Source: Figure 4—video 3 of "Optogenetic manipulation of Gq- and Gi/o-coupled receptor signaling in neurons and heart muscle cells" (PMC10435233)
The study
The authors express light-switchable animal opsins (bistable rhodopsins) that couple to particular G proteins in neurons or heart muscle cells of living zebrafish larvae, and test what light stimulation does to swimming or to the heart.

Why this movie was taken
It is one of three example recordings, one per Gi/o-coupled opsin. This 4-day-old larva, of a line lacking melanophores, expresses lamprey parapinopsin (LamPP, labelled) in cardiomyocytes. It was briefly anaesthetised, embedded in agarose and left to recover. The heart area (a field of 0.17 × 0.25 mm) was lit with 405 nm light for 1 s at about 0.5 mW/mm²; a purple circle marks the light. Single greyscale panel from an infrared camera (67 frames per second when recorded); brightness is not a fluorescent reporter, although the fish also carries TagCFP and mCherry in the heart. The printed clock runs from -2.016 s to 17.983 s; zero is presumably light onset (not stated). No scale bar visible.

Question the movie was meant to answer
Does lighting the LamPP-expressing heart change the heartbeat, and if so, how and when?

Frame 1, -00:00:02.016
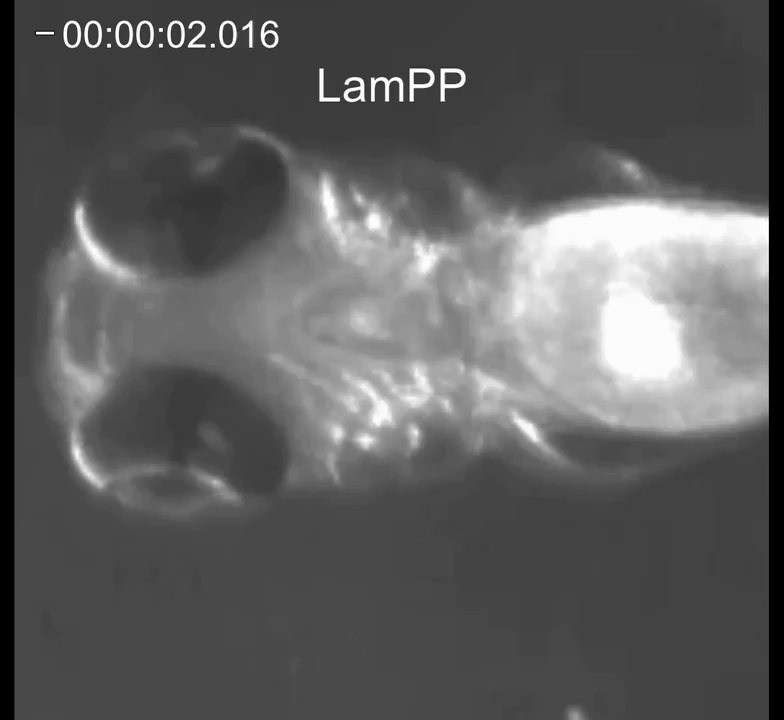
The heart of this 4-day-old zebrafish larva lies at the midline, in the tissue between the gill region behind the dark eyes and the bright front of the yolk. In zebrafish at this age, pacemaker cardiomyocytes at the venous inflow depolarise spontaneously, and the excitation spreads through the atrium, pauses at the atrioventricular canal and then reaches the ventricle, typically two to three times per second. Vagal acetylcholine normally slows this rhythm through Gi/o-coupled muscarinic receptors: Gβγ opens inward-rectifier K⁺ (GIRK) channels, which hyperpolarises the cells, while Gαi lowers cAMP and so weakens the pacemaker drive.

LamPP in the cardiomyocytes should let light enter that same pathway without the nerve. Violet light isomerises its bound retinal, and because the opsin is bistable, the active form can persist after the flash. The experiment therefore asks whether one second of light slows or stops the beat, and how long any effect outlasts it.

About two seconds before presumed light onset, no stimulation circle is present, so this is the unstimulated baseline. The heart is presumably beating, but one frame cannot show rhythm, and the chambers are hard to separate from the overlying tissue; later frames must supply the motion.

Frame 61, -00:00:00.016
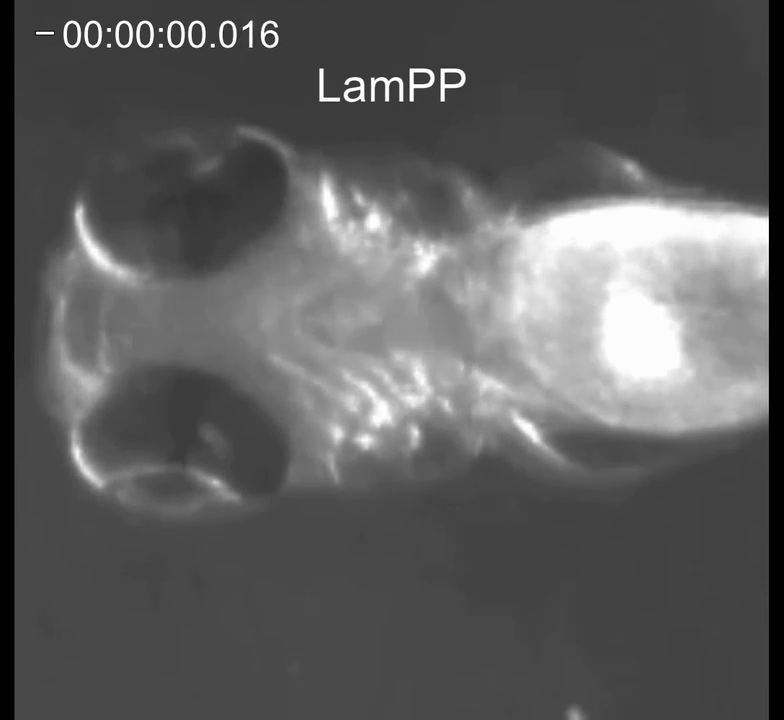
The heart beats fast and regularly through the two seconds before light, about 4.3 times per second, so LamPP expression alone has not stopped it. Between the gill arches and the yolk, the pale central patch of cardiac tissue fades and returns every 0.2-0.27 s, nine times from -2.016 s to just before zero, and it is blurred again at -0.016 s. Tissue beside it darkens when the patch brightens and brightens when it fades. The eyes, gill arches and yolk stay in place, so the movement belongs to the heart rather than to a swimming or drifting larva.

The opposed changes probably come from chambers that empty and fill in turn as excitation passes from atrium to ventricle, with moving walls and blood altering infrared scatter. Which patch is which chamber, and which phase is systole, cannot be settled from this contrast.

Infrared is far outside LamPP's ultraviolet-sensitive absorption, so the opsin should be largely inactive, leaving the pacemaker cells under their own drive. This steady rhythm is the reference against which any slowing or arrest must be judged.

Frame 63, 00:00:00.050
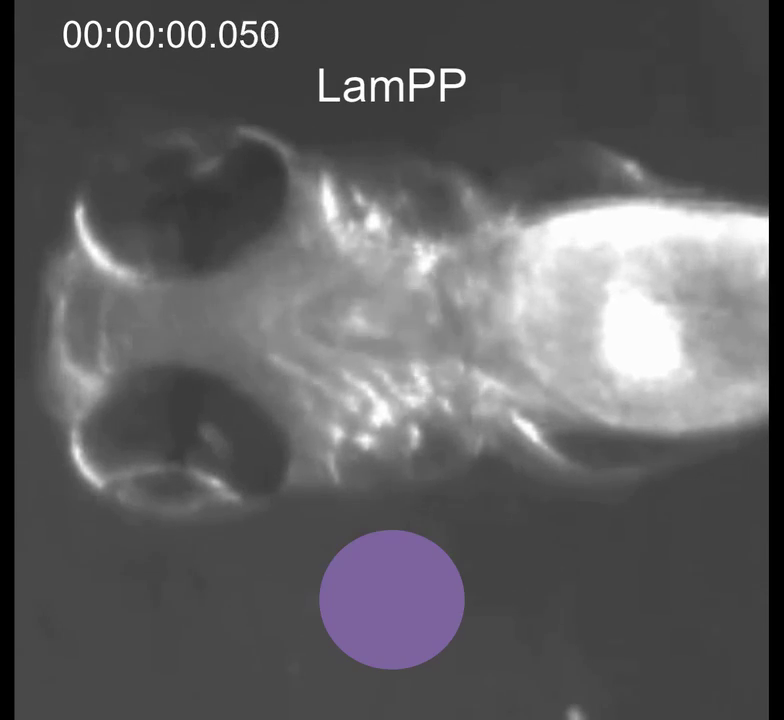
The light is now on, and the heart is still moving. In the 66 ms spanning light onset, the cardiac tissue between the gill arches and the yolk went from a blurred, even grey to a distinct pale patch with a dark lower margin, the same appearance it had during baseline beats. The gill arches, eyes and yolk did not shift, so this is a chamber changing shape, not the larva moving. The stimulation mark confirms that zero is light onset; it sits beside the body as an indicator, while the light itself falls on the heart.

This movement is most likely part of a beat already under way. LamPP probably isomerises within milliseconds, but the steps that follow (Gi/o activation, Gβγ release and GIRK opening) typically take on the order of hundreds of milliseconds in other GPCR systems. Cardiomyocytes already excited would therefore finish their contraction. The test is whether the pacemaker fires the next beats.

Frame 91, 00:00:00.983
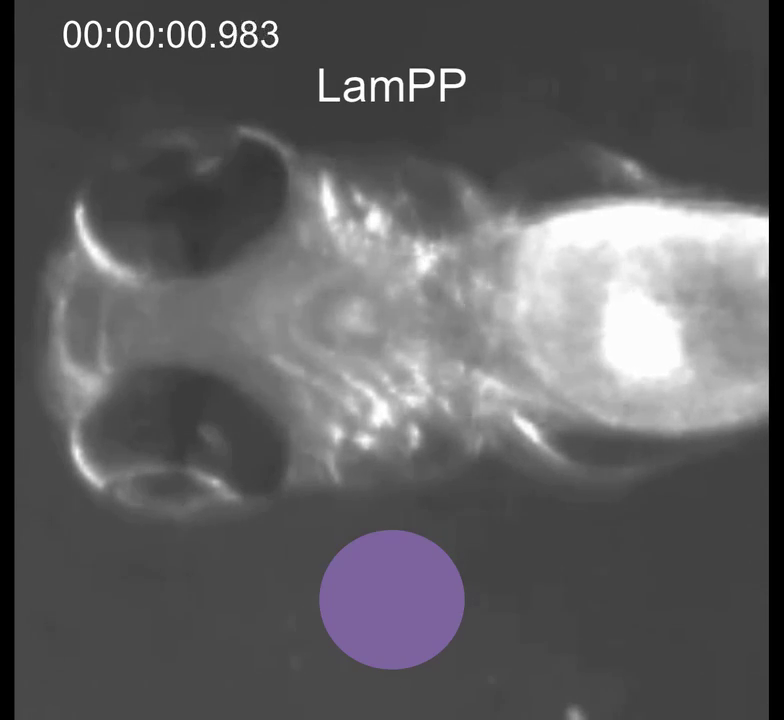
The heart stops beating about 0.3 s after light onset, while the light is still on. The beat under way at 0.050 s finishes: the pale patch fades by 0.12-0.18 s and returns, rounder and ringed, by about 0.32-0.38 s. It then stays at a level between its two baseline extremes up to 0.983 s. At the baseline rate of about 4.3 beats per second, two or three further beats should have fallen in that stretch, so the pacemaker has probably stopped firing or its excitation no longer reaches these chambers.

This delay fits the final beat finishing while LamPP's Gi/o signal builds. Such a fast effect favours Gβγ opening GIRK channels and hyperpolarising the cardiomyocytes: in cultured mouse cardiomyocytes, another Gi-coupled opsin slowed beating maximally within about 0.8 s, mostly through GIRK [PMC8721037]. A fall in cAMP usually acts more slowly.

The steady shape is probably relaxed diastole. Tissue beside the patch keeps brightening slowly, as if a slack chamber were still filling. Without an opsin-negative fish, a direct effect of violet light cannot be excluded here.

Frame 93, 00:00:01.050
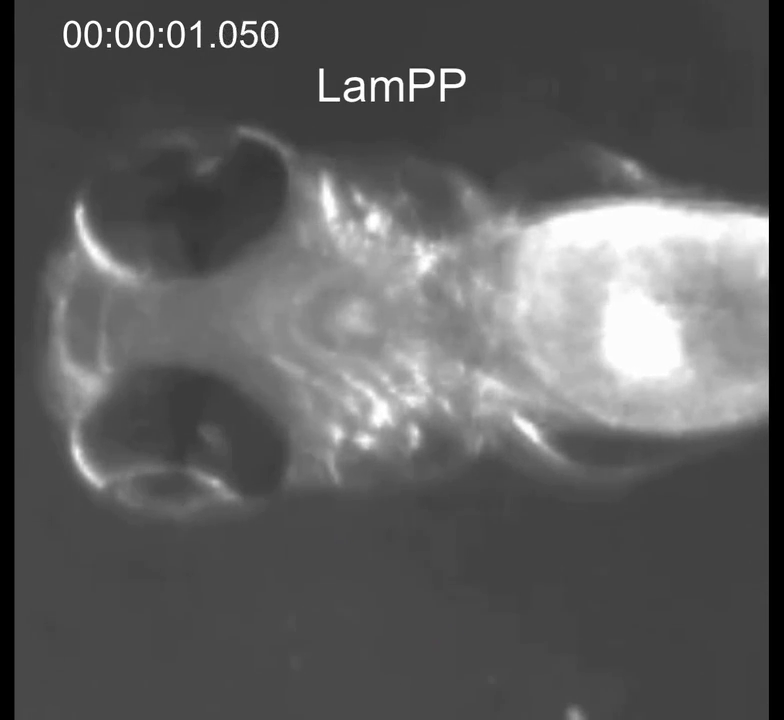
The heart stays still as the light goes off. The stimulation mark has gone by 1.050 s, which confirms the roughly 1 s pulse, yet the ringed pale patch of cardiac tissue between the gill arches keeps the form it has held since about 0.35 s. The quiet period is now about 0.7 s, or some three missed beats at the baseline rate. These last 66 ms alone are shorter than one beat and add little.

Nothing should be expected to reverse this quickly. Even if LamPP switched off at once, Gα would need time to hydrolyse its GTP and recapture Gβγ before GIRK channels closed. In addition, lamprey parapinopsin's active form is stable in the dark and is switched off by longer-wavelength visible light; in mouse neurons, the hyperpolarisation it causes persists after a 405 nm pulse [PMC8097317]. The opsin may therefore keep signalling. How long the heart stays silent from here will show how far the signal outlasts the light.

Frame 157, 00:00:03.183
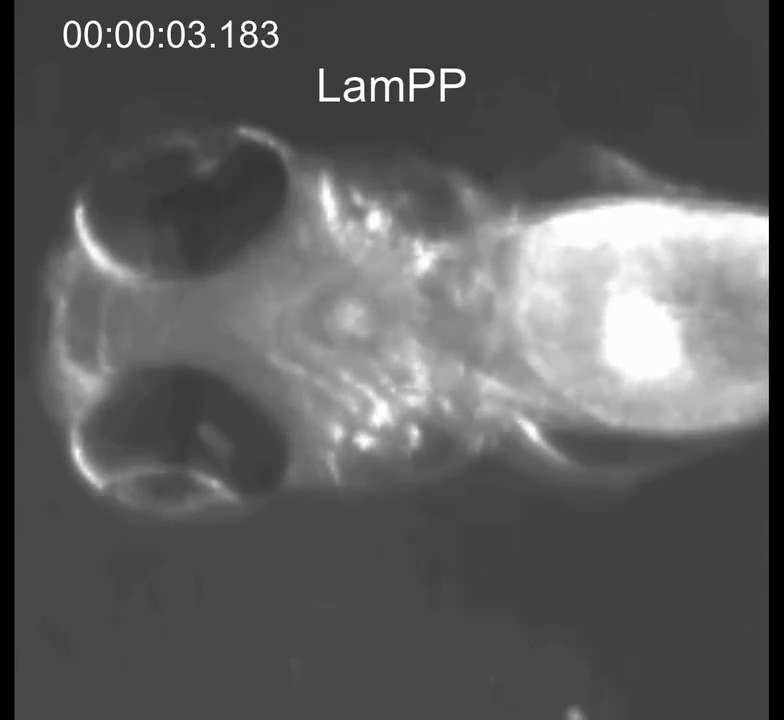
The heart remains arrested for more than two seconds after the light has gone, so LamPP's signal clearly outlasts its stimulus. From 1.050 to 3.183 s the ringed pale patch between the gill arches never goes through the fading and return seen with each baseline beat. At about 4.3 beats per second, some nine beats are missing in this stretch alone, so the arrest inferred earlier is now firm.

So many missed beats without light suggest that Gi/o is still being activated, or that its downstream effects decay slowly. GIRK current probably holds the pacemaker cells below threshold, with lowered cAMP perhaps now adding to it.

The patch grows slightly brighter and rounder, and a grey band at the front of the yolk becomes clearer. This slow change could be blood pooling in the inflow and slack chambers, though it is too faint to be sure. The larva can probably tolerate such a pause because, at this age, zebrafish take up much of their oxygen through the skin.

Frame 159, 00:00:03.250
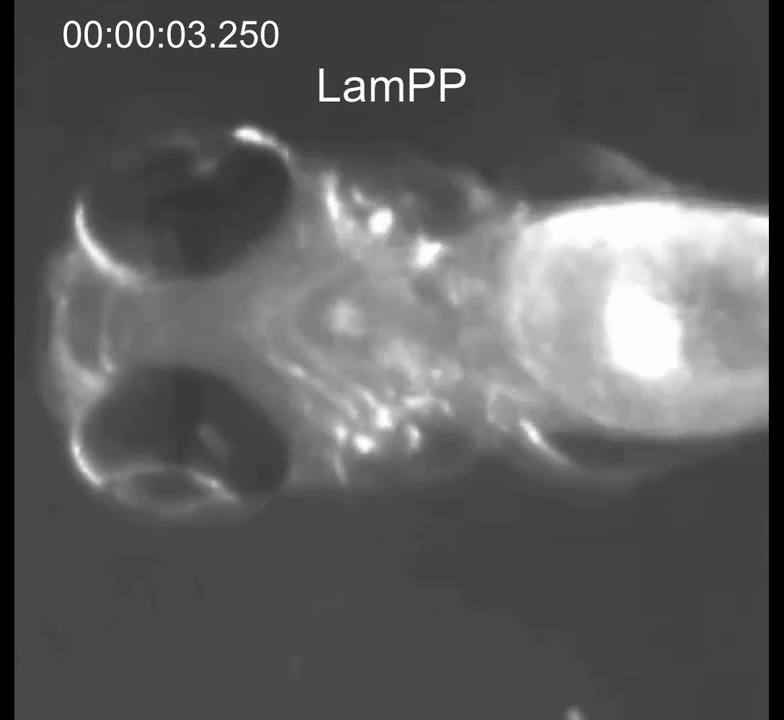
The larva makes a small, fast movement that reaches well beyond the heart, so it is probably skeletal muscle acting rather than the heartbeat returning. Within 66 ms the gill-arch structures on one side shift and change shape, the rim of the eye on that side brightens and moves slightly, and the front of the yolk edges toward the head. The baseline beats left all of these in place. A contraction of jaw or gill muscles, or a brief trunk twitch against the agarose, would tug on the whole region like this. LamPP is in cardiomyocytes, so motor neurons and skeletal muscle should remain active during the arrest; whether the twitch is spontaneous or provoked by it cannot be told.

The pale patch persists, slightly displaced and smaller, while a second pale area appears beside it. Moving tissue could produce both, but a single beat hidden within the movement cannot be excluded. Repeated changes in the heart once the body settles would be needed to show recovery.

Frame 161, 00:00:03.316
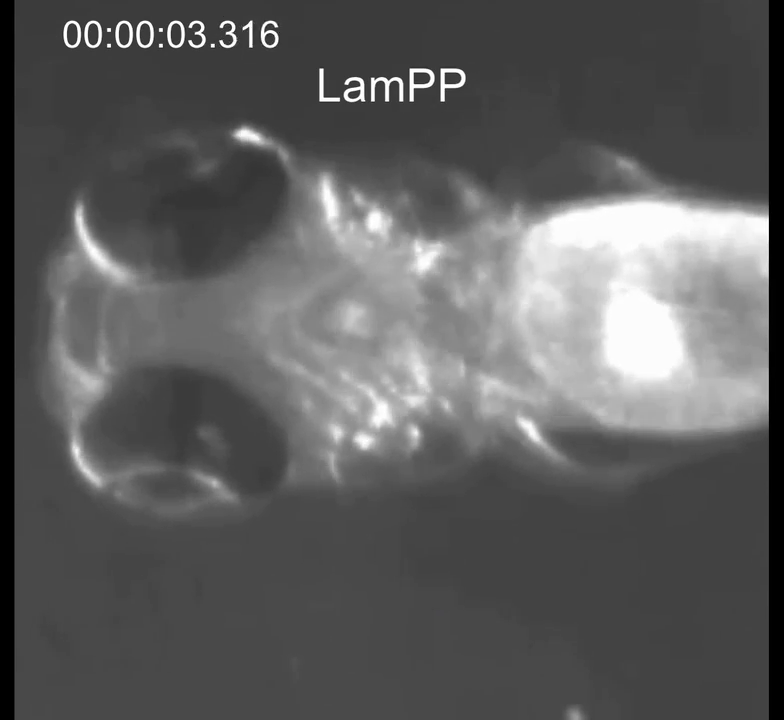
The twitch is still under way, and the heart shows no clear beat of its own. Over these 66 ms the front of the yolk slides back toward the tail, reversing its earlier shift. The gill-arch structures change shape on both sides, and some edge slightly toward the head, while the snout and most of the eye outlines stay put. Because neighbouring parts move in different directions, this is local deformation rather than the whole larva drifting. Jaw, gill or anterior trunk muscles contracting and then relaxing are the likely cause, with the soft yolk and heart region pulled along.

The pale patch of cardiac tissue survives, displaced a little toward the tail, and does not fade as it did in baseline beats. The second pale area beside it becomes longer and streakier, probably because the tissue is being stretched. The simplest reading is that LamPP's Gi/o signal still holds the heart silent while skeletal muscle works normally, but a weak contraction could be masked by this motion.

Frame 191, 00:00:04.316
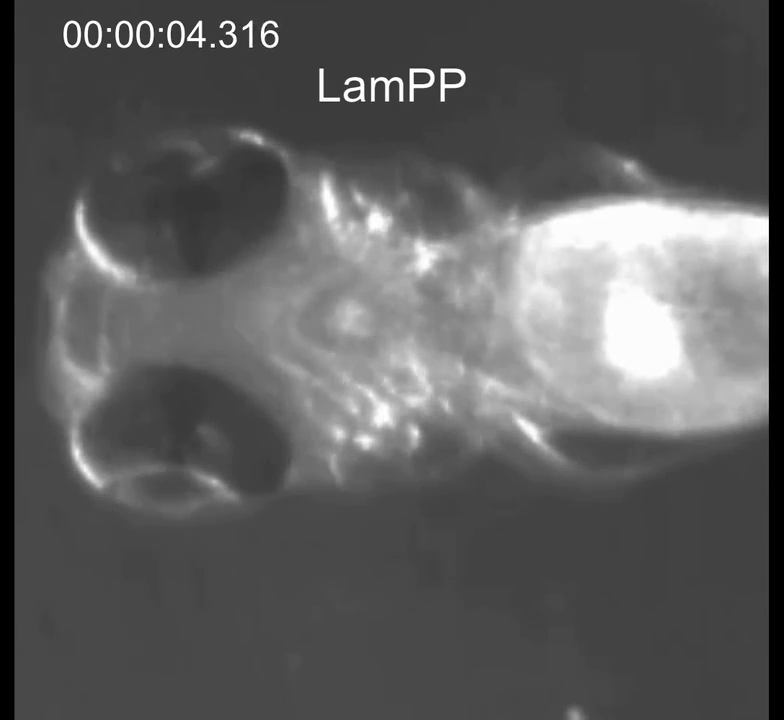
The larva's twitch ends, but the heart stays arrested, now more than three seconds after the light went off. The gill arches and yolk hold nearly still from about 3.45 s, and the eye rim that brightened during the twitch dims again, as expected if the muscles have relaxed. With that masking motion gone, the pale patch of cardiac tissue and its dark surround keep the same form at every moment up to 4.316 s. None shows the fading seen in baseline beats, so the movement at 3.2-3.3 s did not mark the return of a regular rhythm.

The tug of the twitch evidently did not restart the heart either, which fits pacemaker cells still held well below threshold, probably by GIRK current, with Gi/o signalling persisting. The patch becomes slightly larger and its surround clearer after the twitch, probably as the tissue recoils or blood seeps back into a slack chamber. This drift is far slower than a contraction.

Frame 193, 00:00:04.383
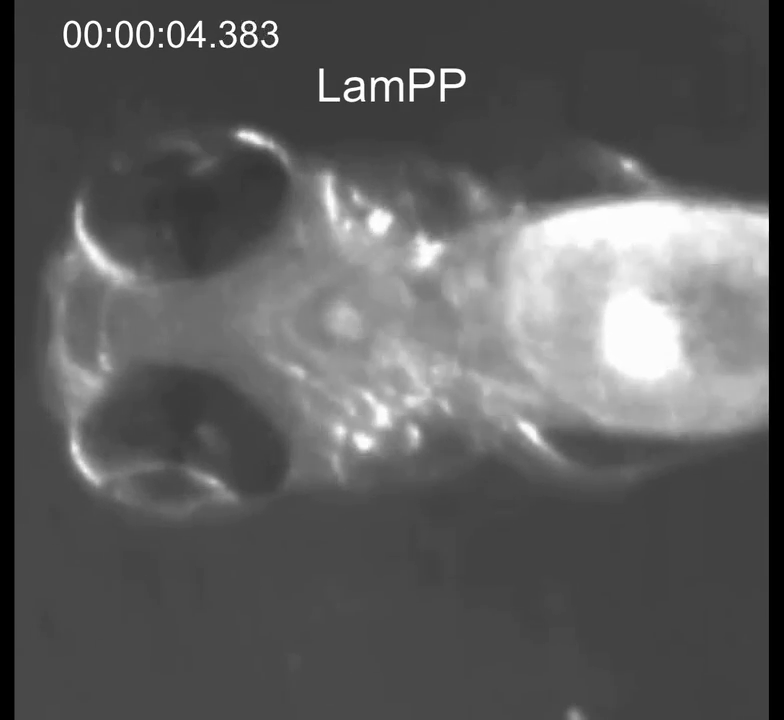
The larva twitches again, about 1.1 s after the first twitch and in much the same way, while the heart shows no clear beat. Within 66 ms the front of the yolk moves toward the head, the rim of one eye brightens and the gill-arch structures shift on both sides. Because this reaches from eye to yolk, skeletal muscle of the jaw, gills or anterior trunk is the likely source.

The pale patch of cardiac tissue is carried slightly toward the head but stays round and ringed, without the fading of a baseline beat. A paler area also appears beside it, as it did in the first twitch, so tissue being pushed forward probably explains both.

Two similar events could be the start of repeated mouth or gill movements, or of body twitches, and might be a response to the arrest, but two are too few to tell. A slow, isolated heartbeat coinciding with each cannot be excluded until the tissue settles.

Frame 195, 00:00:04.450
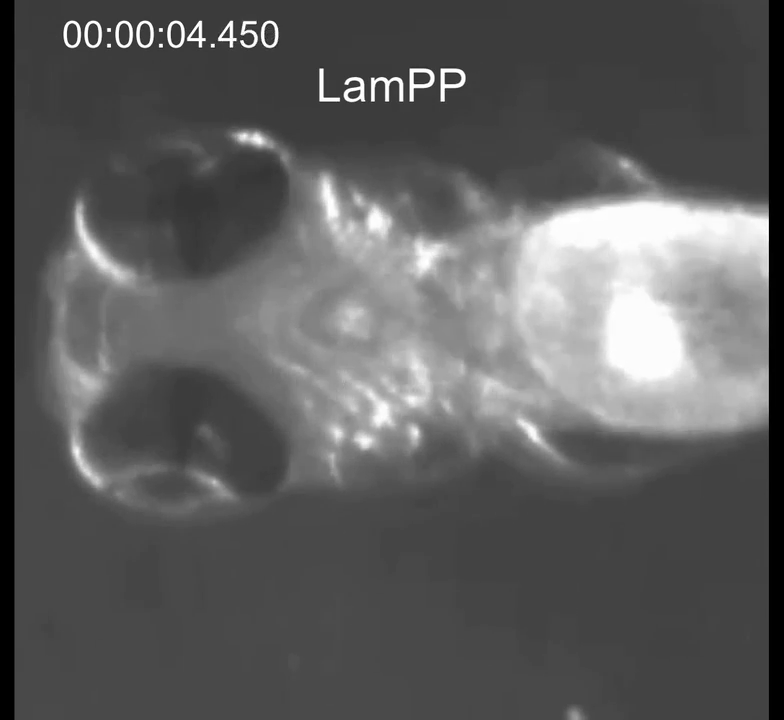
The second twitch enters its return phase, and the heart still shows no separable beat. Over these 66 ms the front of the yolk slides back toward the tail, reversing the shift just before, and the gill-arch structures change shape on both sides while the snout and eye outlines stay almost still. The first twitch ran through the same forward-then-back sequence at the same pace, so this looks like one stereotyped muscle action, probably of the jaw, gills or anterior trunk, rather than random struggling.

The pale patch of cardiac tissue is carried a little toward the tail but keeps its bright centre and dark surround. The tissue between it and the yolk becomes streakier, as expected if it is being stretched. LamPP's Gi/o signal therefore probably still silences the heart. However, two such similar events about 1.1 s apart would also fit a very slow escape beat tugging on its neighbours, so the muscle explanation remains provisional.

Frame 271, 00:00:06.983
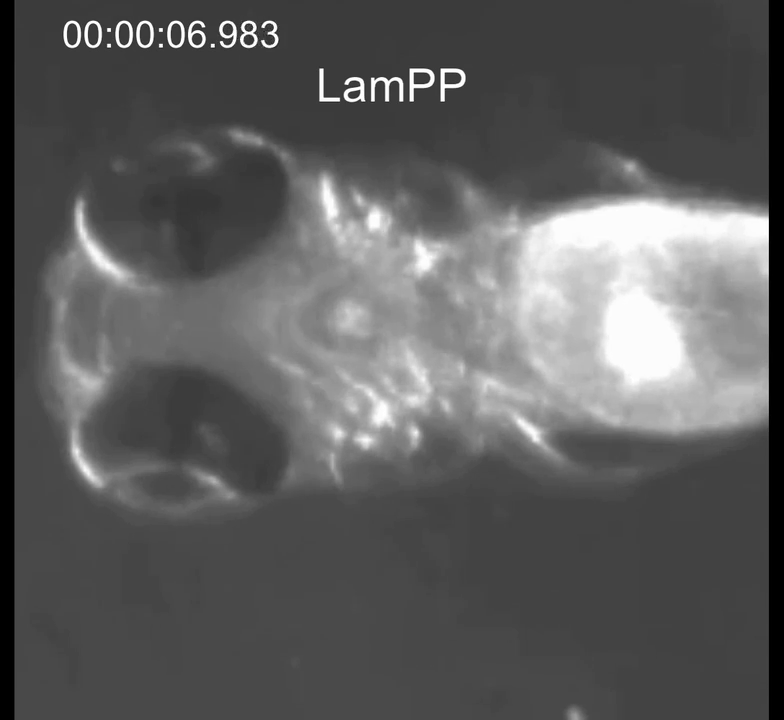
The heart stays silent for nearly six seconds after the light, once the second twitch has died away. The brightened eye rim dims and the gill arches and yolk hold their places by about 4.9 s. From then to 6.983 s the pale patch of cardiac tissue keeps its round, ringed form, without a single fading like that of a baseline beat.

At the baseline rate of about 4.3 beats per second, nearly 30 beats have been missed since about 0.35 s. That probably requires continuing Gi/o activation by LamPP's stable active form, rather than slow decay of a one-second signal, with GIRK current holding the cardiomyocytes hyperpolarised.

No third twitch follows, so the two earlier events were not the start of a regular series about 1.1 s apart. This weakens the idea that they were slow escape beats tugging on their neighbours, and favours brief skeletal muscle contractions.

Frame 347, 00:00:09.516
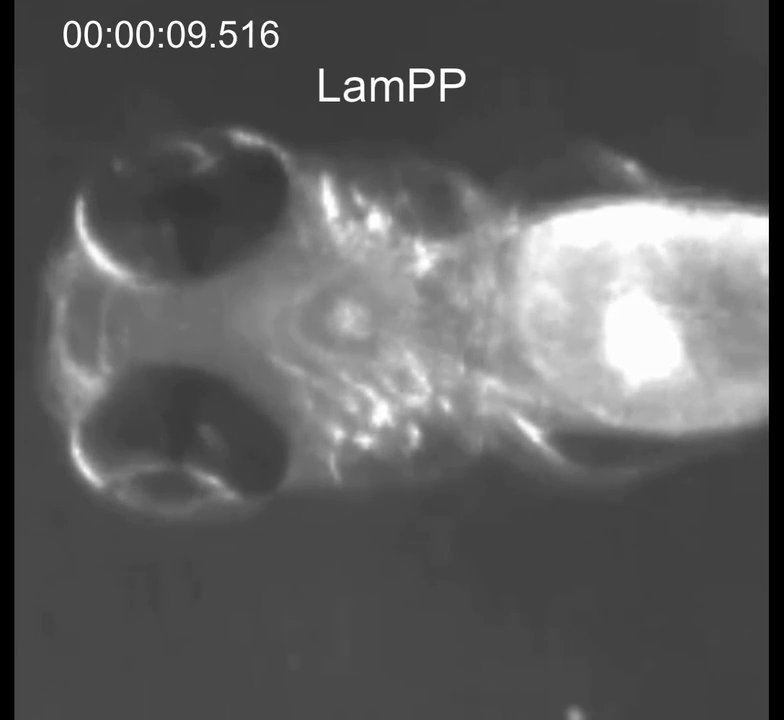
The heart remains silent about 8.5 s after the light, with no sign of its rhythm recovering. The pale patch of cardiac tissue and its dark surround keep the same form throughout 6.983 to 9.516 s. At the baseline rate of about 4.3 beats per second, roughly 40 beats have now been missed.

Between this patch and the yolk, where the venous inflow and atrium probably lie, the tissue grows gradually brighter and streakier, most clearly by 9.05-9.516 s. Blood slowly shifting or pooling in slack vessels could do this; the change is smooth, without repeated contraction.

Infrared should not drive LamPP's active form back to its resting state, so recovery probably depends on receptor kinases and arrestin uncoupling it from Gi/o. In zebrafish pineal cells the kinase GRK7a contributes to shutting off a related parapinopsin, and in the lamprey pineal β-arrestin removes it from the membrane [PMC7881645]; which proteins would act in cardiomyocytes is not known here. The steady gills, eyes and yolk show no further twitch.

